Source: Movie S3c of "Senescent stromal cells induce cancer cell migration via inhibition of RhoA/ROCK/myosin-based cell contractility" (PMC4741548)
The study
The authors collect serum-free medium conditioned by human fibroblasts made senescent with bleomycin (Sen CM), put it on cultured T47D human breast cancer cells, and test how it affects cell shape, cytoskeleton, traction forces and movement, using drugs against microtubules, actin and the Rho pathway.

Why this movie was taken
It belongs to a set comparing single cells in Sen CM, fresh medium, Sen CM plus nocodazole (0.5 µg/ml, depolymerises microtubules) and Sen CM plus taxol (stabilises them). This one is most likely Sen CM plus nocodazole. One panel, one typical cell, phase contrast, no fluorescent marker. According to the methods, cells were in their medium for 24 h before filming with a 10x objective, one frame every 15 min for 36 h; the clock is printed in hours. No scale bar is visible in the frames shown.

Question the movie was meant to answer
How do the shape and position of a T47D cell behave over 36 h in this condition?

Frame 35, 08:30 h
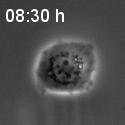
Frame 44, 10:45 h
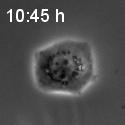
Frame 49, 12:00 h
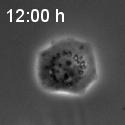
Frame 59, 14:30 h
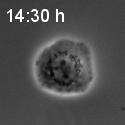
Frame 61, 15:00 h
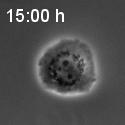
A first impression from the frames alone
The nucleus first turns one way, pauses, then reverses as the cell relaxes from hexagon to round. The notes count rotation from 10:45, but that time is a turning point. By eye on the sheets, the lines from the top nucleolus to the other two swing about 10-20 degrees clockwise between 08:00 and 10:45, while the outline tightens into a hexagon. They hold until about 12:15, then swing roughly 25-35 degrees counterclockwise by 15:00, while the edge fills out and area peaks. Later turning is slower. Net rotation from the start is therefore nearer 50-60 degrees, with the fastest part confined to a few hours. Inference: rotation is tied to changes in cortical tension or spreading (torque stored and released) and is not a steady motor-driven spin. That would fit a mainly actomyosin drive if microtubules are weakened. Chiral actin swirling, known in other isolated round cells, could also bias the direction.

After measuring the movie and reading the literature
Nucleus in still cancer cell turns both ways
In one round breast cancer cell that hardly moved, the nucleus turned about 22 degrees clockwise, paused, and turned back about 26 degrees within seven hours, with no consistent link to changes in the cell's area or outline.

The tests that would establish a cause are missing: there is no clean second cell, no cytoskeletal marker and no perturbation of rotation. What follows concerns one cell.

In that cell the nucleus does turn one way, stop and turn back. Three nucleoli tracked through 145 frames turn clockwise by 22 degrees between 08:00 and 10:45, hold until about 12:15, and turn counterclockwise by 26 degrees by 15:00, against scatter of 1.8 degrees. Registration of nuclear texture gives -19, 0 and +23 degrees. A motionless nucleus with equal noise gives at most 3.4 degrees on a statistic where the data give 22. Swapping one nucleolus for a neighbour is excluded by smooth paths and a fourth co-moving body. The surrounding ring and periphery turn the same way by about half as much or less, so the camera did not simply rotate.

The stored-torque meaning is not supported. Area grows during the clockwise turn, peaks at 12:45 and falls while the return turn continues. Across the six runs between turning points, area changes show no consistent sign. Of twelve shape tests only circularity passes an uncorrected threshold (r = 0.30, p = 0.04), and circularity does rise slightly, 0.956 to 0.971, as the return begins. A coupling confined to this event cannot be excluded.

The episode is one of several: turning points above 8 degrees occur at five times, the latest with faster swings but a deforming nucleolar triangle. Yet it is not plain random wandering. Shuffling this cell's own steps reproduces so large a reversal in only 1-3% of trials, a figure flattered by choosing the windows afterwards. Organised runs lasting hours describe it better.

Repetition is not shown. In s002, probably fresh medium, two nucleolar lines swing but the third does not, so rigid rotation is doubtful. The other four movies opened have no trackable sets of nucleoli. That makes 0 of 5.

The source paper follows whole-cell centroids, shape and traction; the passages read, Figures 1-5 and the supplementary text contain no nuclear angle. The nearest work opened, on isolated Caco-2 cells, reports always-clockwise rotation of nucleus and cytoplasm at about 50 degrees per hour, independent of microtubules and dependent on actin, and describes earlier work with either direction.

Conclusion: a real, slow, reversing nuclear rotation in one cell, a new example of a known behaviour. Actomyosin drive and the treatment itself are inferred.

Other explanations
1. Torque stored in the hexagon and released on rounding: about 12%. For: the counterclockwise turn begins as area nears its peak; circularity rises from 0.956 (frame 44) to 0.971 (52); across the movie circularity correlates with angular velocity (r=0.30, circular-shift p=0.04); and the reversal is more organised than a short-memory walk. Against: area grows during the clockwise turn; circularity changes by only 0.015 and 1 of 12 shape tests passes an uncorrected 0.05 threshold (area r=0.18, p=0.25; its rate r=-0.15, p=0.33; polygon index r=-0.08, p=0.65). Over the six runs between turning points, area changes are -173, +28, +156, +176, -67, -58 px^2 for turns of -18, +9, -19, +80, -24, +22 deg: no consistent sign. One cell cannot exclude a coupling limited to this event.

2. Nucleolar rearrangement or out-of-plane tilt: about 12% for frames 33-61, higher later. In 33-61 the residual is mostly 0.2-0.7 px, on sides of 8-14 px, and four bodies plus texture agree.

3. Fixed chiral swirl: about 5%. The main cell turns both ways; a bias with interruptions cannot be tested on one cell.

4. Tracking error or swap: about 2%.

5. Dynein/microtubule drive versus actomyosin: a question of cause, not separable here.

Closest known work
PMC12387757 (eLife 2025; opened by passages), the nearest: nuclei of singly isolated round Caco-2 cells rotate with the cytoplasm at about 50 deg/h, always clockwise seen from above; unaffected by nocodazole, stopped by latrunculin A. Same: isolated round carcinoma cell, nucleus and nearby cytoplasm turning. Different: ours is about 5-10 times slower and reverses. Its discussion cites Kumar et al. 2014 (not found by search, not opened), whose achiral actomyosin model allows either direction, and Chin et al. 2018 (not opened), MDCK cells in 3D culture turning in either direction with a bias. What is left as new: one T47D example of a within-cell reversal.
PMC6432717 (abstract opening only): chiral actin swirling in confined fibroblasts; epitheliocytes arrest at a circular actin pattern; not nuclear angle.
PMC6237597 (opened by passages): nuclear rotation in Caco-2 monolayers; no reversal in the passages read.

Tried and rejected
First outline segmentation leaked onto clock text and granules; replaced by a constrained contour. Polar registration of s009 and s016 drifted by 25-106 deg but was not used: no independent nucleoli to validate it, static phase shading, cell-centred axis. Granule-cluster angle: too noisy. s002 cell A was first read as a repeat with the opposite net direction; withdrawn because one of three lines does not turn. s002 cells B and C have one nucleolus or crowded small ones. s011 and s012: nucleoli not resolvable. Near-random-walk description: narrowed after the surrogate test.

